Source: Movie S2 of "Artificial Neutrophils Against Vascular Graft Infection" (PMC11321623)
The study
The authors build cell-free "artificial neutrophils" (AN), spherical droplets about 2–10 µm across, and test their movement, their production of hypochlorous acid and their effect on bacteria. Each AN is a coacervate of DNA and a positively charged polymer, loaded with nanoparticles carrying two enzymes (glucose oxidase and chloroperoxidase), and wrapped in a phospholipid membrane carrying catalase.

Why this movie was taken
It is part of the in vitro antibacterial tests. A diluted AN dispersion was added to Staphylococcus aureus suspended in phosphate-buffered saline, and the mixture was filmed by confocal laser scanning microscopy. Green: S. aureus stained with FITC. Red: AN labelled with Cy5.5. Where the two colours overlap the image looks yellow to orange. Single panel, no untreated control shown. The printed clock runs from 00:00 to 09:56, read as min:s because the paper gives a 10 min co-incubation; 272 frames, so about 2.2 s apart. Printed scale bar 20 µm.

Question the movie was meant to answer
How are the AN and the bacteria distributed relative to each other during 10 min of co-incubation, and does this change?

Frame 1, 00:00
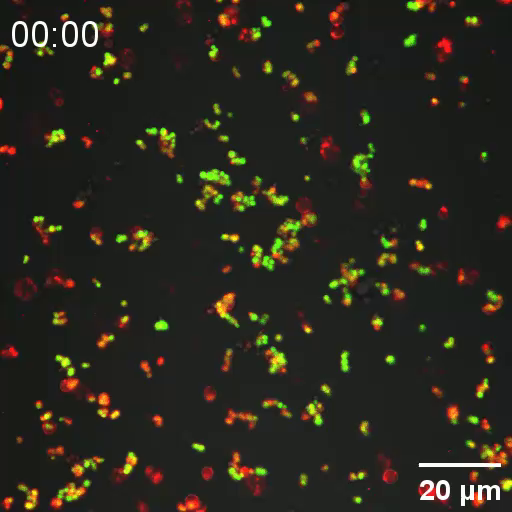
The system pairs *Staphylococcus aureus*, non-motile cocci about 1 µm wide that stay in clusters after division, with cell-free droplets that imitate a neutrophil's oxidative attack. In an AN, glucose oxidase turns glucose and oxygen into gluconic acid and H₂O₂, and chloroperoxidase uses that H₂O₂ with chloride to make hypochlorous acid, the role myeloperoxidase plays in a neutrophil. Membrane catalase splits H₂O₂ into water and oxygen, which could help propel the droplet. Saline supplies chloride, but the background does not say whether glucose was added. The movie tests whether droplets and bacteria come together; FITC does not report viability, so killing cannot be read directly.

The two populations are already intermixed and widely associated when the clock starts. FITC-labelled cocci occur singly, in pairs and in grape-like clusters, some with little Cy5.5. Many others carry both labels, while several AN appear as faint Cy5.5-rimmed spheres about 3–6 µm across, some with cocci against them. Many Cy5.5-rich bodies are only coccus-sized, so they may be small AN, AN fragments or bacteria coated with AN material. Contact probably began during mixing, perhaps aided by exposed polycation binding the negatively charged bacterial wall, though optical overlap or dye transfer could also produce double labelling.

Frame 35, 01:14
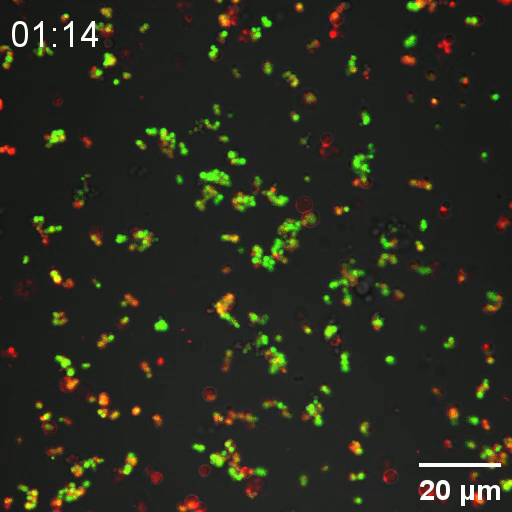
Over this first minute the association grows mainly by deposition, as new material joins a largely stationary population. Most cocci, clusters and several AN keep their positions. A free 1 µm coccus should diffuse roughly 10 µm in this time, so they are probably stuck to the chamber floor or to one another. The visible AN show no sustained swimming or pursuit.

By about 00:37, FITC-rich clusters appear in formerly empty spots, one with Cy5.5-labelled material beside it. Another lands against a rimmed AN at lower centre and, within about ten seconds, bridges it to the mixed aggregate alongside. A nearby double-labelled chain gains more bodies by 01:01. These arrivals are probably bacteria and AN sinking into the focal plane, since clumps settle faster than single cells; local flow could also carry them in.

Cy5.5 fades by about a quarter in settled material across the whole field, while FITC does not fall. Such a shared, steady loss fits bleaching or weakening detection of Cy5.5, so dimmer bodies are not evidence of AN breakdown. Several AN nevertheless show crisper rims, probably through slight refocusing.

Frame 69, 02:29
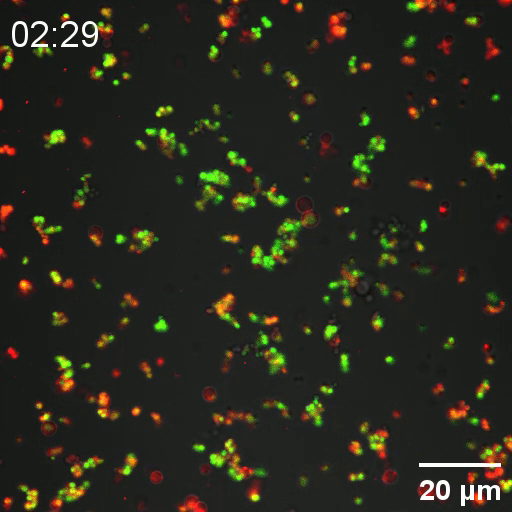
The mixed population keeps growing by accretion, and arriving material often carries Cy5.5 or both labels, so many AN-bacterium complexes probably formed in suspension before landing. In the lower right, a few FITC-labelled cocci appear beside a settled cluster at about 01:28, and double-labelled material joins by 01:39. Nearby, a second Cy5.5-labelled body lands beside a single double-labelled one and makes it a clump. Resident cocci barely move, which fits sedimentation and sticking better than AN swimming toward targets. Polycation bridging between bacterial walls could hold these clumps together.

At the left edge, a small double-labelled pair arrives at 01:43 and slides over a pale AN by 01:54. The AN remains faintly visible at first, so this is landing on top rather than collapse. At lower left, a rimmed AN gives way to compact Cy5.5-rich bodies, through collapse or a similar landing. The paired rimmed AN near the centre persist.

Cy5.5 brightens by about a third in bodies everywhere between 02:01 and 02:05, with no FITC change. That simultaneous step must come from detection or display, so it does not show bacteria gaining AN material.

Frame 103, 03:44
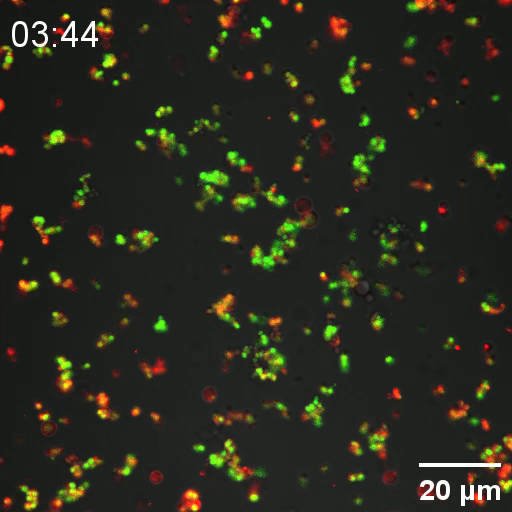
Sedimentation from above now has direct support: arriving bodies show first as dim, blurred shapes in transmitted light and then gain fluorescence as they enter the focal plane. Above the paired rimmed AN, faint shapes at about 02:42 and 02:53 precede a double-labelled body and then a Cy5.5-rich clump nearby. Farther up, a weakly labelled coccus cluster at about 03:20 brightens within ten seconds, then turns, drifts several micrometres and comes to rest against a resident chain by 03:44. Short-range drift or tumbling, followed by adhesion, probably explains that last step. At the lower-centre aggregate, a blurred coccus group at 03:31 becomes a double-labelled fringe.

The cluster that joins the chain is FITC-rich, but it meets the chain at a body carrying both labels and holds a small Cy5.5-labelled body on its flank. AN material could therefore have helped it stick, although staphylococcal surface adhesion alone might suffice. The paired AN remain spherical beside their attached cocci and keep their signals. Cy5.5 brightens once more everywhere at about 03:05 without any FITC change, again a detection or display step rather than uptake.

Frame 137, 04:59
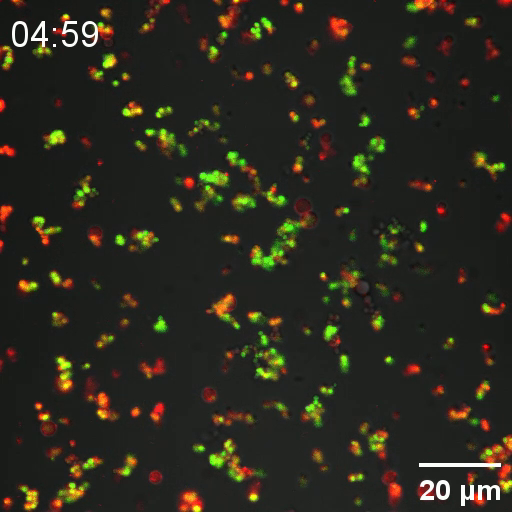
The bacteria and AN are still joining by settling and sticking, and some newcomers now bridge groups that were separate. Left of the paired rimmed AN, a faint shape seen from about 04:21 becomes a Cy5.5-rich chain by 04:46 between two FITC-labelled clusters and makes them nearly continuous. Polycation-rich AN material could be the glue, but a chain lying at a different depth might only look connected. Nearby, a double-labelled coccus pair appears at 04:21 and tumbles for some twenty seconds, alternately elongated and compact, before it comes to rest by 04:46. Entering focus and sticking are thus separate steps. Farther up, a blurred coccus group at 04:08 settles as a double-labelled cluster by 04:35.

A round Cy5.5-rich body, about 3 µm wide, appears beside a FITC-rich cluster by 04:21 and then holds its place. By contrast, a Cy5.5-filled AN of similar size at lower left fades in and out of focus from 04:06 to 04:39 while moving about 16 µm past a mixed cluster without sticking. That is several times the distance expected from diffusion, so flow probably carries it just above the floor. The paired AN remain intact.

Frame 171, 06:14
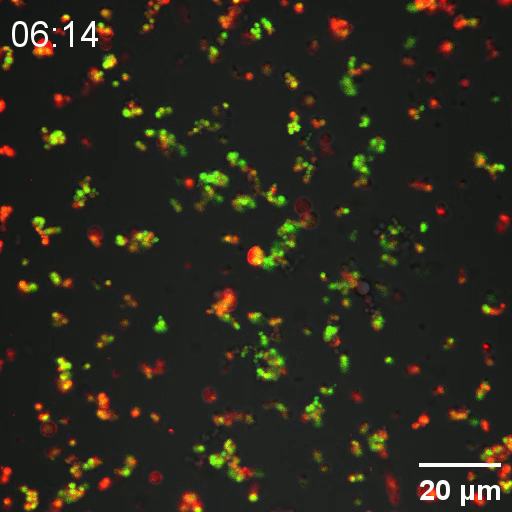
An abrupt change in AN structure is this interval's main event. In the lower right, a rimmed AN present since the start loses its rim and transmitted outline between 05:01 and 05:03, and the brighter Cy5.5-rich body touching it spreads into its place. Their combined Cy5.5 signal hardly changes, which fits coalescence or collapse onto the neighbour better than release into the saline, although a shift of the upper body over the AN is possible. The elongated remnant then persists and slowly dims.

Some larger AN remain mobile. In the lower left, a Cy5.5-rich AN about 3 µm wide comes into focus beside double-labelled cocci at about 04:57, moves roughly 7 µm away by 05:12, wavers and is gone from view by 05:49, while those cocci stay put. It was probably passing rather than bound. Its travel is fast for diffusion alone, so local flow or propulsion could contribute; the path shows no pursuit.

Elsewhere settling continues. A dim shape at 05:23 becomes a Cy5.5-rich body by 05:36 and holds firmly against the central FITC-labelled chain, covering some of its cocci. A blurred Cy5.5 body reaches the mixed clump below by 06:14.

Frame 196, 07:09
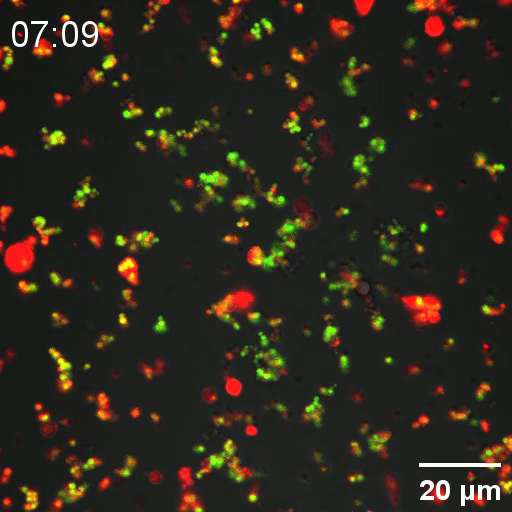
The deposit is now gaining large AN that look filled with Cy5.5-labelled material, unlike the dim, rimmed residents. A 7 µm AN at the left edge goes from a blur at 06:51 to a sharp sphere by 07:00, so it probably descended into focus. Others, about 4-5 µm wide, appear near the top right and beside a rimmed AN at lower centre. Bigger droplets should sink faster, so such late arrivals suggest a higher start or flow bringing them in. Their brightness may reflect an intact labelled core or less bleaching.

Below the centre, a bright AN lands on a mixed aggregate by 06:22 and a second lobe joins by 06:31; they look like one ovoid by 06:51, through coalescence or just overlap. To the right, an irregular Cy5.5-rich clump settles into several lobes that stay distinct, perhaps kept apart by their membranes.

Double-labelled cocci also extend a lower-left chain by 06:40. Resident bacteria beside the new AN barely move.

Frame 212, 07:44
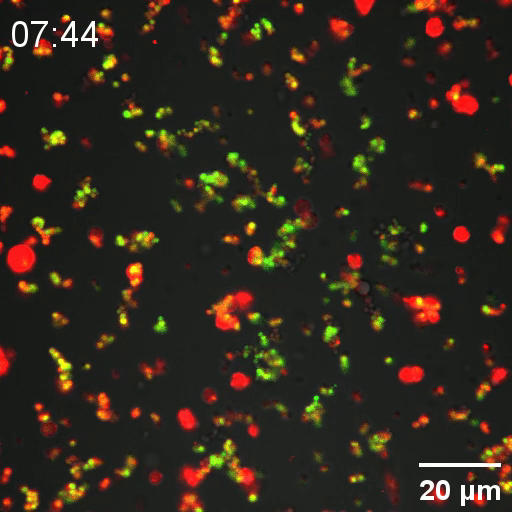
The deposit is now receiving mainly large, Cy5.5-filled AN carrying little obvious FITC, a change from the smaller mixed complexes that landed earlier. About ten bright bodies, mostly 3-5 µm wide, arrive in 35 s. One above the central-right mixed group goes from a faint spot at 07:15 to a sharp droplet by 07:33; another, at lower right, is a dark blur at 07:20, irregular at 07:26 and bilobed by 07:37. Both fit settling into focus. If the AN were added above the bacteria, droplets this size might plausibly need minutes to sink several hundred micrometres.

Some land on open floor and others against occupied sites. The bright AN present by 07:44 touch cocci no more often than random placement among the same bacteria would give, so landing looks unguided. A new AN joins the far side of the aggregate below centre by 07:35. The ovoid already there stays single and smooth, without its two lobes reappearing, so coalescence remains plausible. The lower-centre AN shifts about 3 µm toward a FITC-labelled cluster by 07:20, then stops short; diffusion or weak drift suffices to explain this. Resident cocci and the paired rimmed AN hold their places.

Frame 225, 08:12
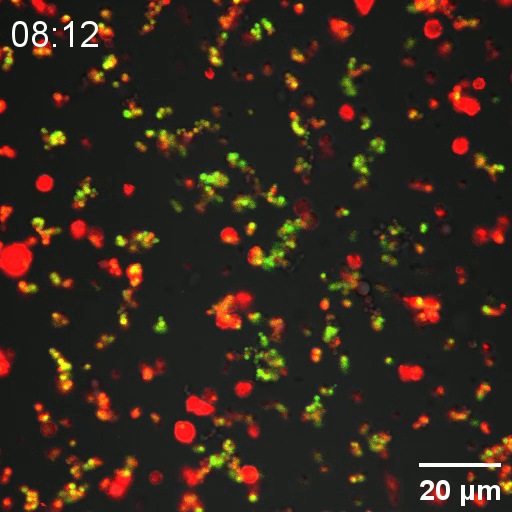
AN deposition continues, and several of the large newcomers shift after they reach the focal plane, so settling and lasting adhesion are separate steps. At lower centre, an AN blurred at 07:53 is sharp by 07:59 and rounds up by 08:12. Its neighbour turns, shifts about 4 µm and by 07:59 is a lobed body against a dim rimmed AN; a smaller dark body already at its tip lights up at 07:55, so it probably met another droplet. At the right, an AN drifts about 5 µm off open floor until it rests beside other Cy5.5 bodies, then blurs. Another disappears from next to a double-labelled chain that stays.

The AN that move more than a micrometre all shift toward the right-hand side of the field, although their paths also wander. A weak shared flow acting on unattached droplets therefore best explains the longer moves, with diffusion superimposed; propulsion is not needed. Stationary bacteria beside them are probably stuck to the floor.

The left-edge AN looks wider, either flattening or bringing its widest section into focus. Lower left, a Cy5.5-rich mass now covers part of a mixed cluster, yet FITC-rich cocci nearby remain uncontacted and still.

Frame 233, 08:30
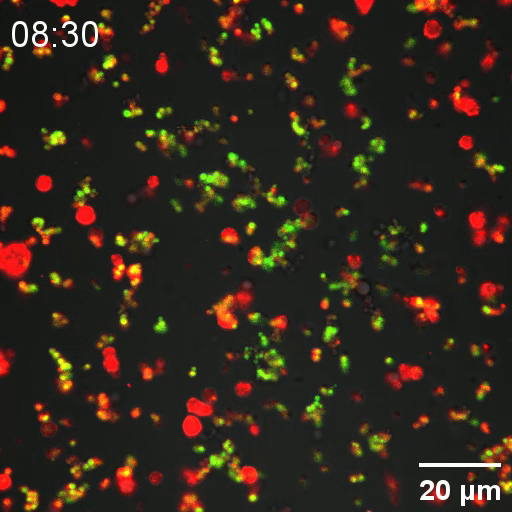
AN and bacteria are still settling, but short-range drift and sticking now shape the deposit more visibly. At the left, a Cy5.5-filled AN slips off its dim neighbour, moves about 4 µm, and by 08:21 rests against a mixed coccus cluster, where it stays. Lower down, a two-lobed AN is a blur at 08:19, sharp by 08:21, then swings upright until its tip meets a small double-labelled group at 08:28. The lower-centre AN likewise closes onto its lobed neighbour without merging. The moving AN share a heading, about 1.5 µm to the right and as much toward the upper edge on average, so weak flow probably brings them to their neighbours. Capture then depends on chance contact, and polycation exposed at the AN surface could help them hold.

A coccus pair lands on open floor by 08:19 and keeps turning, so it is in focus but probably not yet firmly stuck. Most older cocci stay fixed.

The large left-edge AN now looks mottled inside. Its patches were faint at 08:17 and stand out after 08:23, when Cy5.5 drops in one step across the whole field without FITC change. That step relieves display saturation, so the patches may be older vacuoles now revealed rather than newly formed.

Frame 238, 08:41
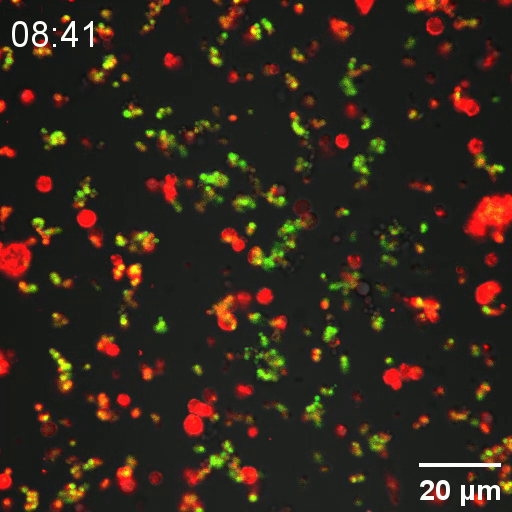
Aggregation in suspension now delivers something larger than a single AN. At the right edge, a Cy5.5-rich mass over 10 µm across is a haze at 08:32, sharpens by 08:37 and covers the AN that had settled there. Its angular outline does not round up, as a fluid droplet would, so it is probably many AN stuck together or gelled coacervate. Patches with FITC signal appear by 08:39, perhaps trapped cocci or bacteria overlapping at another depth. Just below, a two-lobed AN becomes a fuller, notched body about 6 µm wide by 08:37, through partial coalescence or a change in focal section.

The two-lobed AN at lower left does more than rest against its double-labelled group. Strong Cy5.5 covers about a quarter of the group's FITC area at 08:30 and 70% by 08:41, while the cocci stay put. The leading lobe is probably wetting or riding over the bacteria, although one focal plane cannot show which. Above the right-edge clumps, a smaller AN backs off a mixed coccus chain and is touching it again by 08:41, so contact can also be brief.

Inside the left-edge AN the patches deepen although detection is now nearly steady, so some of that change may be real. Older cocci and the paired rimmed AN stay put.

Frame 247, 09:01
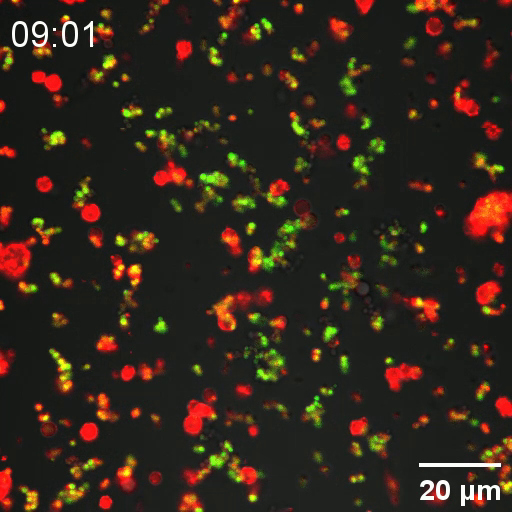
Weak drift, as well as diffusion, is carrying the loosely held AN. Several shift 2-7 µm with a similar heading, among them one at the upper left, one near the upper edge and one at lower left that moves up beside a mixed group. Older cocci nearby stay put, so they are probably stuck.

At the upper left, a second AN sharpens beside the first by 08:52, and the pair then shifts together without merging, as expected if their membranes stick but keep the cores apart. At centre left, a lobed AN clump swings off an FITC-labelled coccus pair, which stays behind, so that contact was weak or only apparent.

The AN on the double-labelled group at lower left behaves differently. It loses its rounded outline by 08:50 and its Cy5.5 now lies over nearly 90% of the FITC area, as a wetting droplet would. At the centre, by contrast, a Cy5.5-rich AN settles on the rim of a mixed coccus cluster by 08:48 and rests there, with most of the cocci still clear of it. Bacterial contact can therefore end in detachment, simple adhesion or apparent spreading. The right-edge mass keeps its angular outline over 20 s, supporting a stuck or gelled aggregate.

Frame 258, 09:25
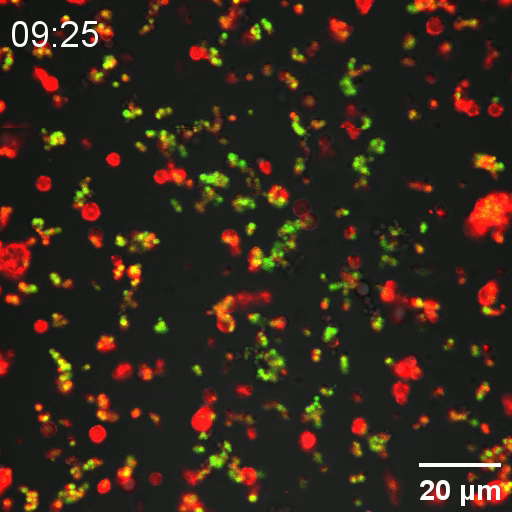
One AN appears to spread over bacteria here, the closest the scene comes to engulfment. The Cy5.5-rich AN on the central mixed cluster sits on its rim until 09:03, then shifts and extends over the cocci. Strong Cy5.5 covers about a quarter of their FITC area at 09:01 and nearly three-quarters by 09:14, while the cocci hold their places. Coacervate exposed through a gap in the membrane could wet the negatively charged walls; elsewhere, coacervate droplets can wet and be wrapped by lipid vesicles within about 15 s [PMC9354246]. One focal plane cannot tell whether these cocci are enclosed or only covered.

AN also seem to join one another. At lower centre, two lobed AN draw into a smooth, pear-shaped body between about 09:05 and 09:25, and their projected area falls by almost 30%, as expected from coalescence or from one tipping over the other. The upper-left pair also loses the gap between its lobes.

Settling continues: a dark blur at 09:14 becomes a Cy5.5-filled AN by 09:21 while drifting sideways, and another lands at the lower-right clump by 09:25, beside an AN that had already begun shifting. Near the top, a loose AN drifts 3-4 µm onto a mixed coccus cluster.

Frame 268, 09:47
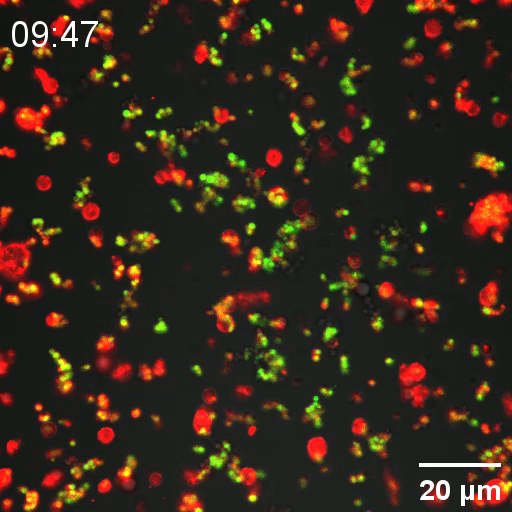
AN deposition continues, while loosely held droplets both gain and lose bacterial contacts, so adhesion looks selective or reversible. At the left, an AN drifts about 3-4 µm onto a mixed coccus group by 09:36 and stays. At the right, a rimmed AN and a multi-lobed clump shift away from FITC-labelled cocci, and near the upper centre another AN backs off an FITC-rich cluster. The cocci stay put each time, so these contacts were weak or only apparent. Surface polycation probably varies between droplets.

A loose AN at the upper left wanders about 3-4 µm and returns, as expected from diffusion, although other tracked movers shift rightward, so weak flow still acts.

Above it, a Cy5.5 haze sharpens into a lobed mass with some FITC signal by 09:40, apparently linked to a coccus cluster by smaller bodies. It probably aggregated before landing. The pear-shaped AN at lower centre stays a single rounded body, which supports coalescence. A small FITC-labelled coccus group meets its base by 09:34 and partly lies within its outline by 09:47. At the central cluster the Cy5.5 cover over the cocci also persists. Both could be partial wrapping or overlap in depth. Older cocci remain fixed.

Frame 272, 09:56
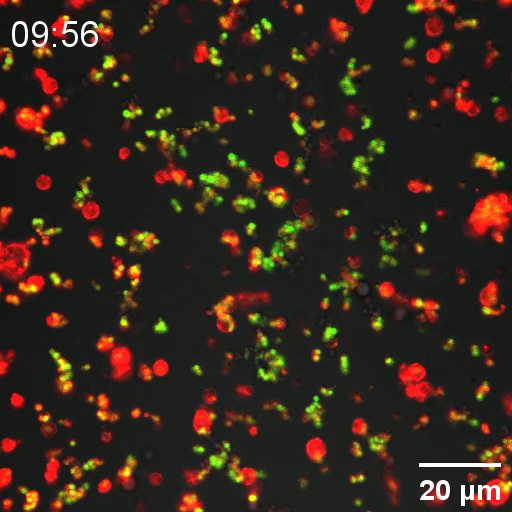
Loosely held AN still move in depth as well as sideways. At lower left, a bright Cy5.5-filled sphere about 4 µm wide holds steady until 09:51, is smaller and uneven by 09:54, and is a dim, mottled body under 3 µm by 09:56. Bleaching is unlikely because neighbours stay bright. Its membrane may have ruptured, but this droplet had been drifting, arriving AN show the same small mottled disc when only their edge is in focus, and the AN seen from 04:06 dimmed and brightened again. Lifting out of focus is therefore at least as likely.

Settling continues nearby: a hazy AN sharpens into a 5 µm sphere against another AN, keeping separate lobes. Farther left, an AN comes into focus from behind a double-labelled coccus group and stays in contact. Other loose AN drift 2-3 µm rightward, consistent with weak flow, while older cocci remain fixed.

Over ten minutes, association began early and grew mainly through settling, drift and reversible sticking, with a few AN apparently spreading over the cocci they touched. Pursuit was not evident, the large AN lie near cocci about as often as chance predicts, and killing cannot be judged from these labels.

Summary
Each AN is built to turn glucose and oxygen into H₂O₂ and then, with chloride, into hypochlorous acid. This short-lived oxidant should act best close to bacteria, so contact matters. At 00:00 *S. aureus* and Cy5.5-labelled material were already intermixed, and about two-thirds of FITC-labelled bodies carried strong Cy5.5, roughly ten times the chance level. Until about 06:00, cocci, small clumps and mixed complexes settled onto a mostly fixed population and extended its clusters; a few filled AN passed close to bacteria without sticking. A rimmed AN vanished into its neighbour at about 05:02. Bright Cy5.5-filled AN then rose from about 2 at 06:14 to 20 at 07:44 and 32 at 09:56, many arriving as blurs that sharpened as they descended. They landed on open floor as well as on bacteria, then drifted, mostly in one shared direction, and attached or slipped away. A mass over 10 µm across, probably aggregated in suspension, settled by 08:37. From 08:30 at least two AN spread over coccus groups they touched, while most older cocci stayed put. Settling, diffusion and weak flow probably explain most movement.

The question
The movie answers this partly. AN and bacteria are intermixed from the first frame, so the onset of contact is missed. Coccus-sized Cy5.5 signal coincides with FITC far above chance throughout, although dye transfer, bleed-through or overlap could explain some of it. The large AN that arrive later behave differently: at 09:56 about 48% lie against the bacterial positions occupied before they came, against 43% expected by chance, though AN covered by FITC signal are undercounted. Their landing therefore looks unguided, and rising AN number alone increases contacts. I saw no sustained pursuit. Cy5.5 intensity cannot be compared over time, because it fades by nearly 40% in two minutes and then steps up near 02:03, 03:05 and 04:30 and down near 08:23 in all bodies, with no matching FITC step. Depth sections and inert-droplet controls are still needed. The movie does not show killing.

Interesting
1. At least two AN appear to spread over bacteria. Just above the paired rimmed AN, Cy5.5 cover over a fixed coccus cluster rises from about a quarter at 09:01 to nearly three-quarters by 09:14; a lower-left group is covered similarly between 08:30 and 08:50. Wetting by exposed coacervate would be a physical parallel to engulfment. Confidence is moderate for spreading and low for enclosure, because overlap would look alike. Test with fast z-stacks and an external FITC quencher.

2. Several filled AN hollow out after landing. At the upper left, left edge and top right, the centre starts brighter than the rim and ends dimmer by 09:56. The 08:23 detection step unmasks part of this, but the loss continues afterwards. Coacervate may leak or form vacuoles, and the dim rimmed residents could be older AN that lost their cores. Confidence is moderate, since focus or bleaching could contribute. Test with z-stacks, separate core and membrane labels, and AN lacking enzymes.

3. At lower right, a rimmed AN that had sat still for five minutes loses its rim within about 2 s, between 05:01 and 05:03, while the Cy5.5-rich body beside it spreads into its place and their combined Cy5.5 is conserved. This suggests coalescence after membrane failure. Confidence is low to moderate from one event, since the neighbour might have slid over it. Test with faster imaging and two differently labelled AN populations.

